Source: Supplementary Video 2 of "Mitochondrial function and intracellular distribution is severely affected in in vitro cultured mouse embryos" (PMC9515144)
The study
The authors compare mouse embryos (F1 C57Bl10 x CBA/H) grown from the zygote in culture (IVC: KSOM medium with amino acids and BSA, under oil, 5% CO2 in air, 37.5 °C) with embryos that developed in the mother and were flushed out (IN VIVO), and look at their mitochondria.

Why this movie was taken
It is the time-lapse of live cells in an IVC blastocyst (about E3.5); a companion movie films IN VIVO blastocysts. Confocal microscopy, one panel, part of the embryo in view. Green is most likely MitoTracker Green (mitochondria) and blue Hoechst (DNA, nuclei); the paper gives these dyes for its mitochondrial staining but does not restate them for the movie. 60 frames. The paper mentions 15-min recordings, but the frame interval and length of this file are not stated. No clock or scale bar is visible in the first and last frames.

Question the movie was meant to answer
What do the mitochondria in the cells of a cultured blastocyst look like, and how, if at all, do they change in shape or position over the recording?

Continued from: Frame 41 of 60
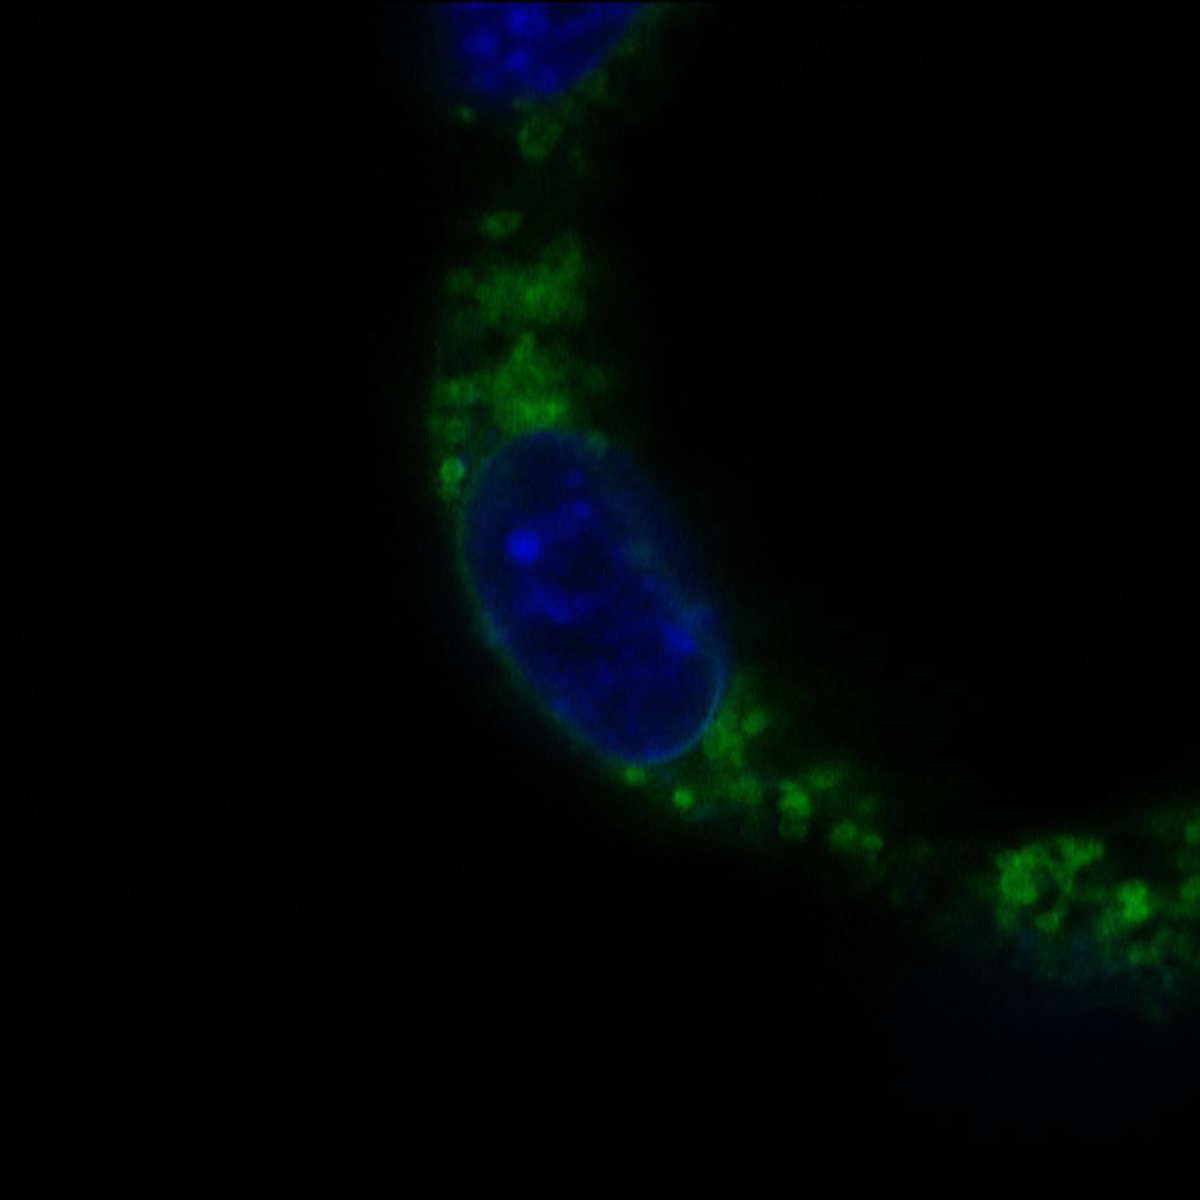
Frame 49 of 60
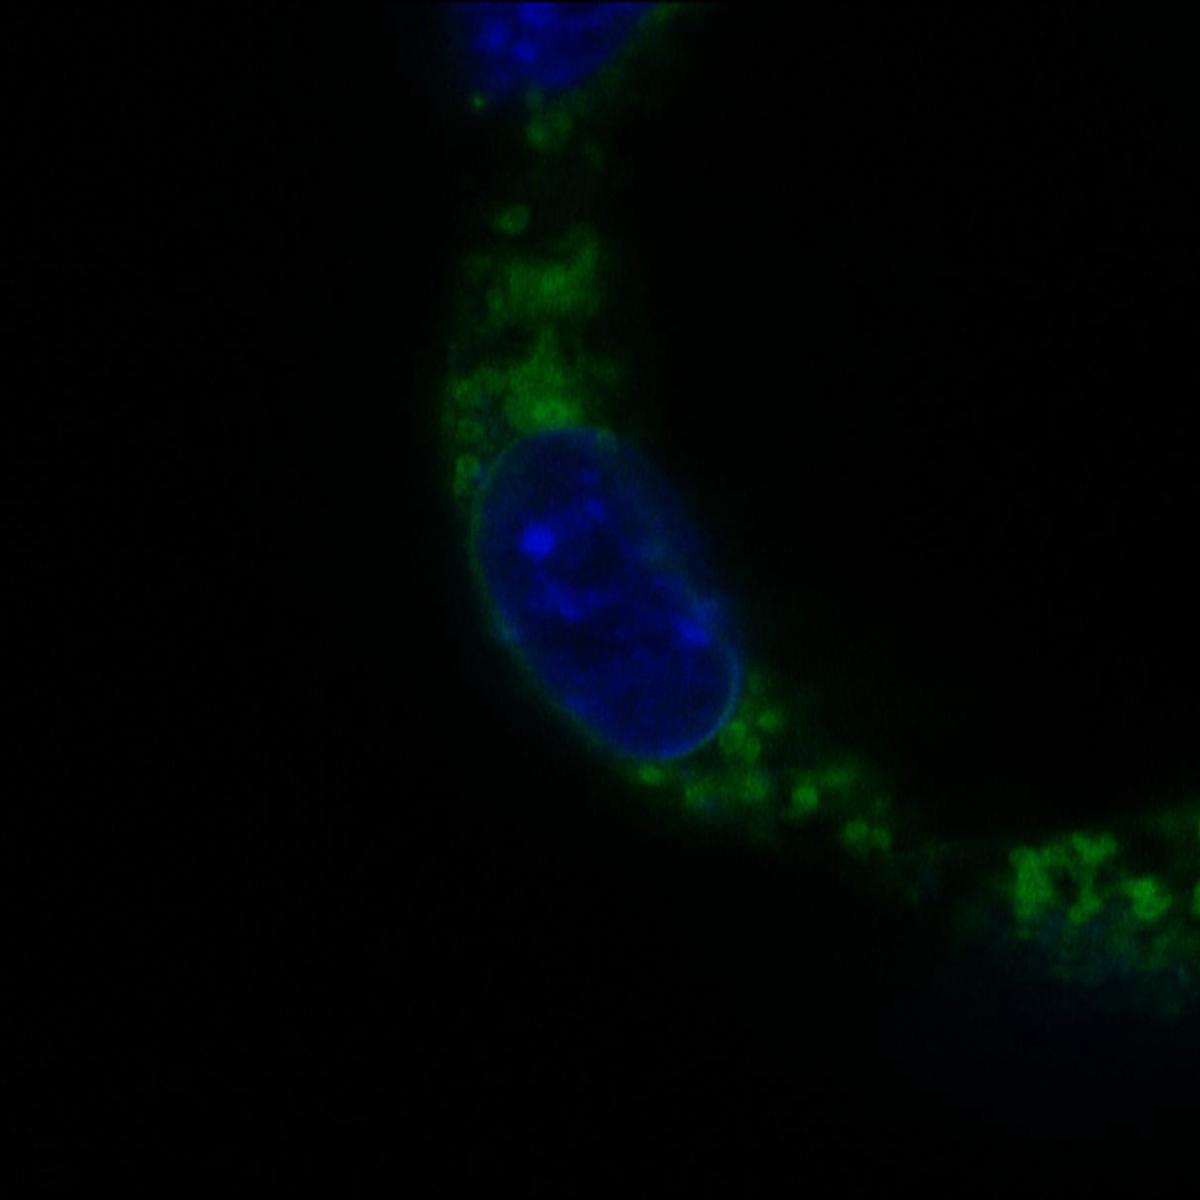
The mitochondria keep their separate, largely rounded organisation, with no sustained transport evident once the slight drift of the whole cell is discounted. At the central nucleus's pole facing the neighbouring cell, a merged-looking patch against the envelope resolves into adjoining round bodies, again favouring contact or overlap over fusion. A small isolated mitochondrion nearby comes to lie against the adjacent cluster and loses its distinct outline, probably through crowding or a slight depth change. The pair farther out still moves with the cell.

Between the nuclei, the isolated oval mitochondrion becomes nearly round and shows a dim centre. Rounding up of one organelle would fit, but so would a flattened or cup-shaped one turning to face the optical plane.

In the neighbouring cell, the strand's tip broadens into a foot turned toward the other limb, so the arch now nearly encloses the unlabelled gap while the strand itself stays thin. Mitochondria packed around a vesicle or lipid droplet would fit, but so would a branched organelle.

The outer mitochondrion dims, while its Hoechst-channel punctum weakens and shifts along its inner edge. That mobility slightly favours an adjoining vesicle over a fixed nucleoid, although focus drift could contribute. Both nuclei remain in interphase.

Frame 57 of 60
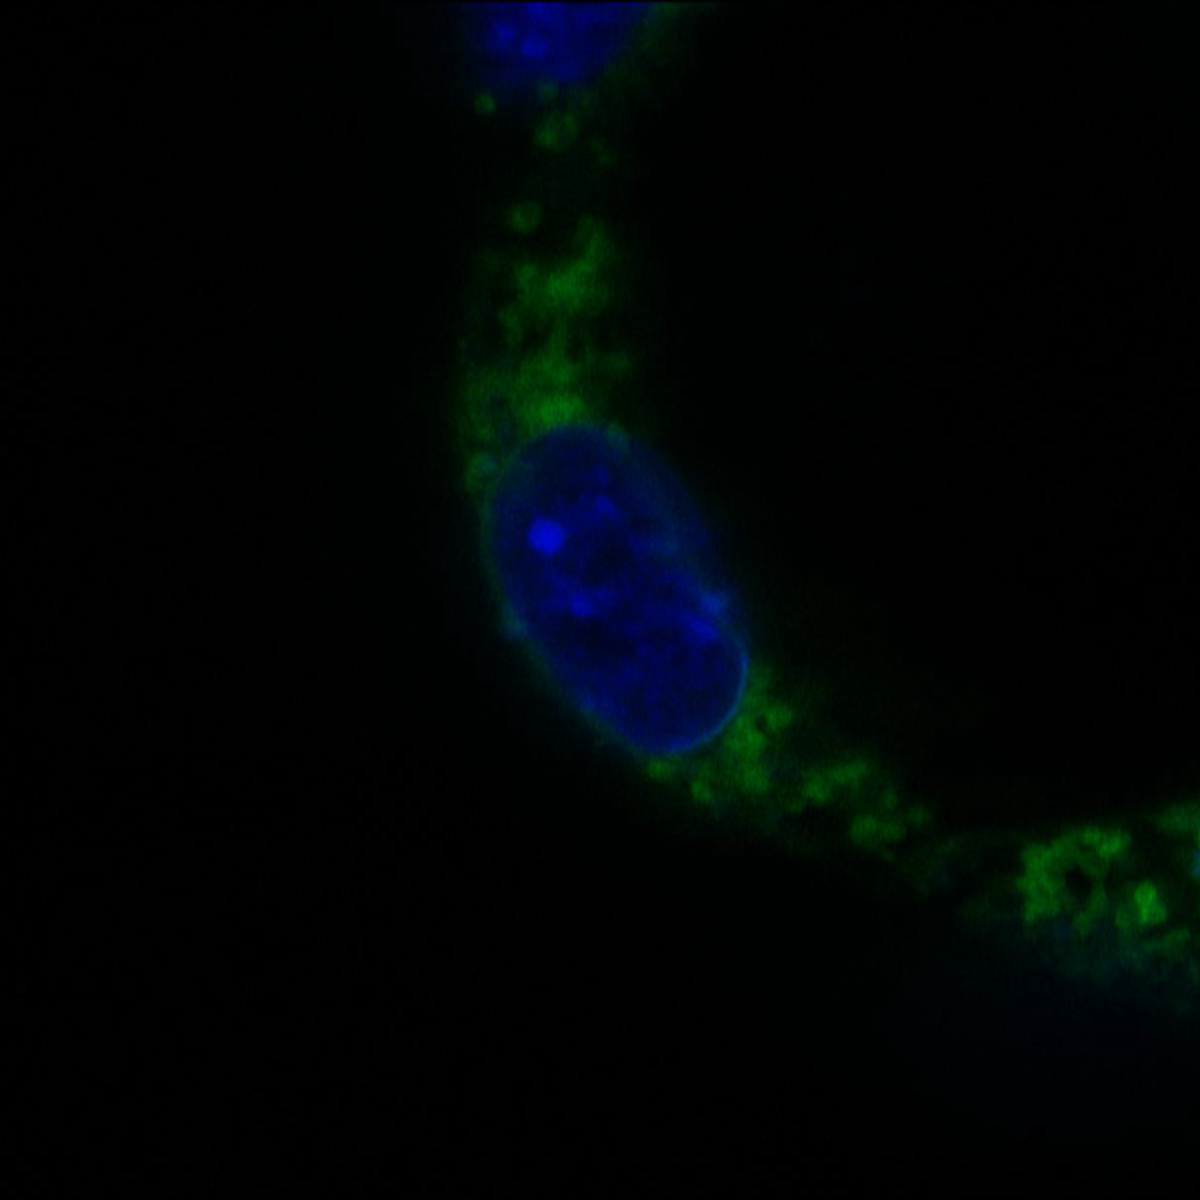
The mitochondria still rearrange only locally, but several near the central nucleus now look less discrete. In the thin cytoplasm toward the neighbouring cell, a round, dim-centred mitochondrion appears on the outer side of the bright one and touches it; both then lose their outlines and become part of an irregular, elongated patch. The pair farther out stays close together but less distinct, and the bodies against the nuclear envelope merge into a band by the end. Contact or fusion could explain this, but depth drift and fading of the label probably contribute; similar patches resolved again earlier.

In the neighbouring cell, the near-complete ring persists around the unlabelled gap, and a second, smaller opening shows where the strand forks. The durable ring fits mitochondria packed around a vesicle or lipid droplet, although the fork and the thin strand keep a curved, branched organelle possible.

Between the nuclei, the isolated mitochondrion stays round with its dim centre, and the larger one beside the upper nucleus now breaks up into uneven bright patches around its centre. Rounded, ring-like forms therefore persist near the end, alongside the strand, without a broad tubular network or sustained transport. Both nuclei remain in interphase.

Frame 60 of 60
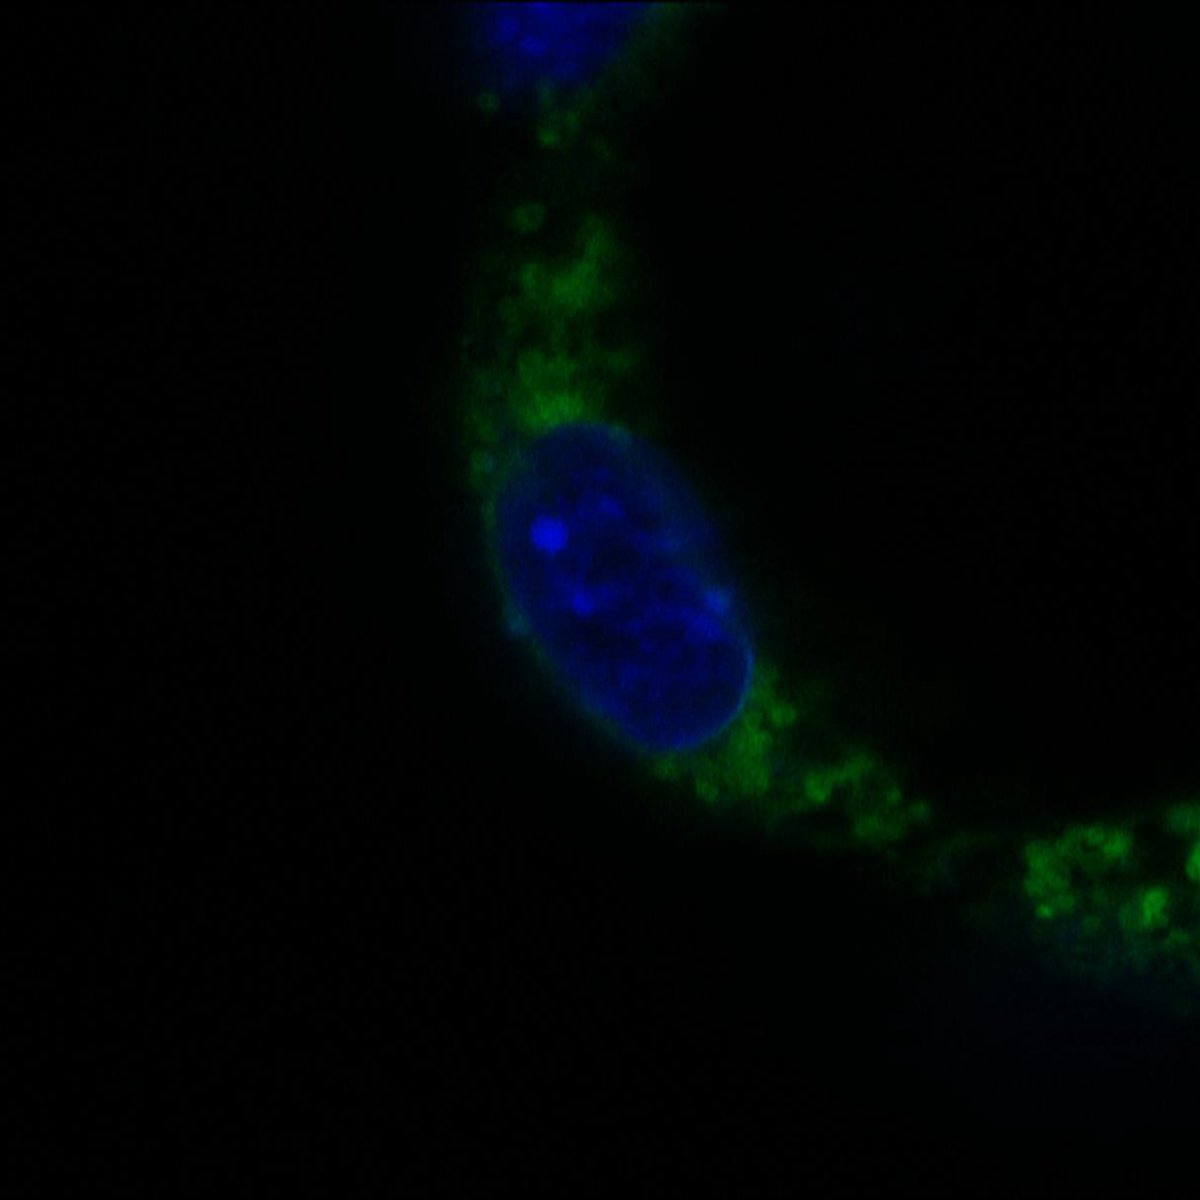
The mitochondria finish mostly as rounded bodies exchanging contacts locally, though their outlines are less distinct than at the start. In the thin cytoplasm toward the neighbouring cell, a bright rounded body reappears at the nuclear end of the elongated patch, while another near the nuclear envelope stays distinct. This again favours contact or overlap over completed fusion, although the patch and the pair farther out remain partly blurred. The isolated mitochondrion between the nuclei keeps its rounded form.

In the neighbouring cell, the near-complete ring loosens within a few frames, its inner strand thins and breaks up, and the gap loses its round outline. A vesicle or droplet leaving the plane, a shifting cluster or a slight depth change would all fit, so the gap's identity stays open.

Across the recording, these cultured cells show durable rounded mitochondria, some ring-like, with one long-lived strand and arch but no extended network or sustained transport. Part of the loss of detail is probably fading of the mitochondrial label, which dims while the central nucleus's Hoechst signal does not. Whether culture causes the rounded form requires the IN VIVO comparison. Both nuclei remain in interphase.

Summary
Presumed mural trophectoderm cells form a thin epithelium around what is probably the blastocoel. In other work, such cells pump sodium so that water follows and expands the cavity, and mitochondria supply much of the ATP. This movie does not measure pumping or respiration. Times are frame numbers because the interval is unknown; if the file spans the paper's 15 minutes, it would be about 15 s per frame.

At frame 1, mostly separate, rounded mitochondria crowd the cytoplasm around the nuclear poles, with few along the flanks of the central nucleus. They jostle and trade neighbours throughout. Between the nuclei, one round body is followed by an oval (about frames 20 to 44) that becomes nearly round with a dim centre from about frame 46. In the neighbouring cell, a thin strand seen from about frame 11 becomes the inner limb of an arch by frame 26, nearly encloses a gap from about frame 44 and breaks up by frame 60. Possible fusions near the central nucleus at frames 33 and 57 at least partly resolve later. Cells and nuclei shift together by about a sixth of a nuclear length, and both nuclei stay in interphase. The mitochondrial label fades by more than a third while the central nucleus's Hoechst signal does not, so label fading as well as depth drift makes late blurring weak evidence for remodelling.

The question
Mitochondria in these cultured cells are mostly separate and rounded, some with dim centres, and clustered near nuclear poles (clearest in frames 1 and 17). They move locally, touching and separating, without sustained transport once whole-cell drift is discounted, and no extended tubular network forms. The strand and arch are the main exception and the main larger-scale rearrangement.

The movie answers partly. Form is clear early and still recognisable late. Fusion, fission and speed stay unresolved: the optical section is thin, focus drifts and the interval is unknown. In the companion IN VIVO movie, many trophectoderm-like outer cells show longer, curved, thread-like mitochondria, so by eye the cultured ones look rounder and more separate. One recording from each group, with different cells in view and some IN VIVO nuclei probably in mitosis, cannot show that culture causes this. Electron microscopy elsewhere describes elongated, tubular trophectoderm mitochondria in mouse blastocysts (PMC7277391).

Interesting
Dim-centred mitochondria recur through the movie, including the large one beside the upper nucleus from frame 17. This could mean swelling, an internal vacuole or a curled organelle. Culture in air makes vacuolation worth testing, since vacuolated mitochondria were more abundant in mouse IVF blastocysts grown in 20% oxygen (PMC7277391). I am confident of the appearance, not the cause. Correlative electron microscopy, and imaging at lower light dose, would test structure and imaging stress.

A mitochondrial pair in the thin cytoplasm comes together, separates by frame 17, closes by nearly a third by frame 25, then holds or slowly tightens its spacing while moving with the cell. Tethering to cytoskeleton or endoplasmic reticulum is possible, but crowding could suffice; confidence is moderate to low. Tracking pairs in three dimensions, with microtubule or actin disruption, would help.

Neighbouring-cell mitochondria curve around an unlabelled gap from about frame 26, with a forked strand as one limb, and loosen only at the end. They might contact a lipid droplet or vesicle, or form a branched organelle. Confidence in the arch is fair, in any contact low. Lipid and endosome dyes in z-stacks could identify the gap; photoactivated matrix GFP would test continuity.

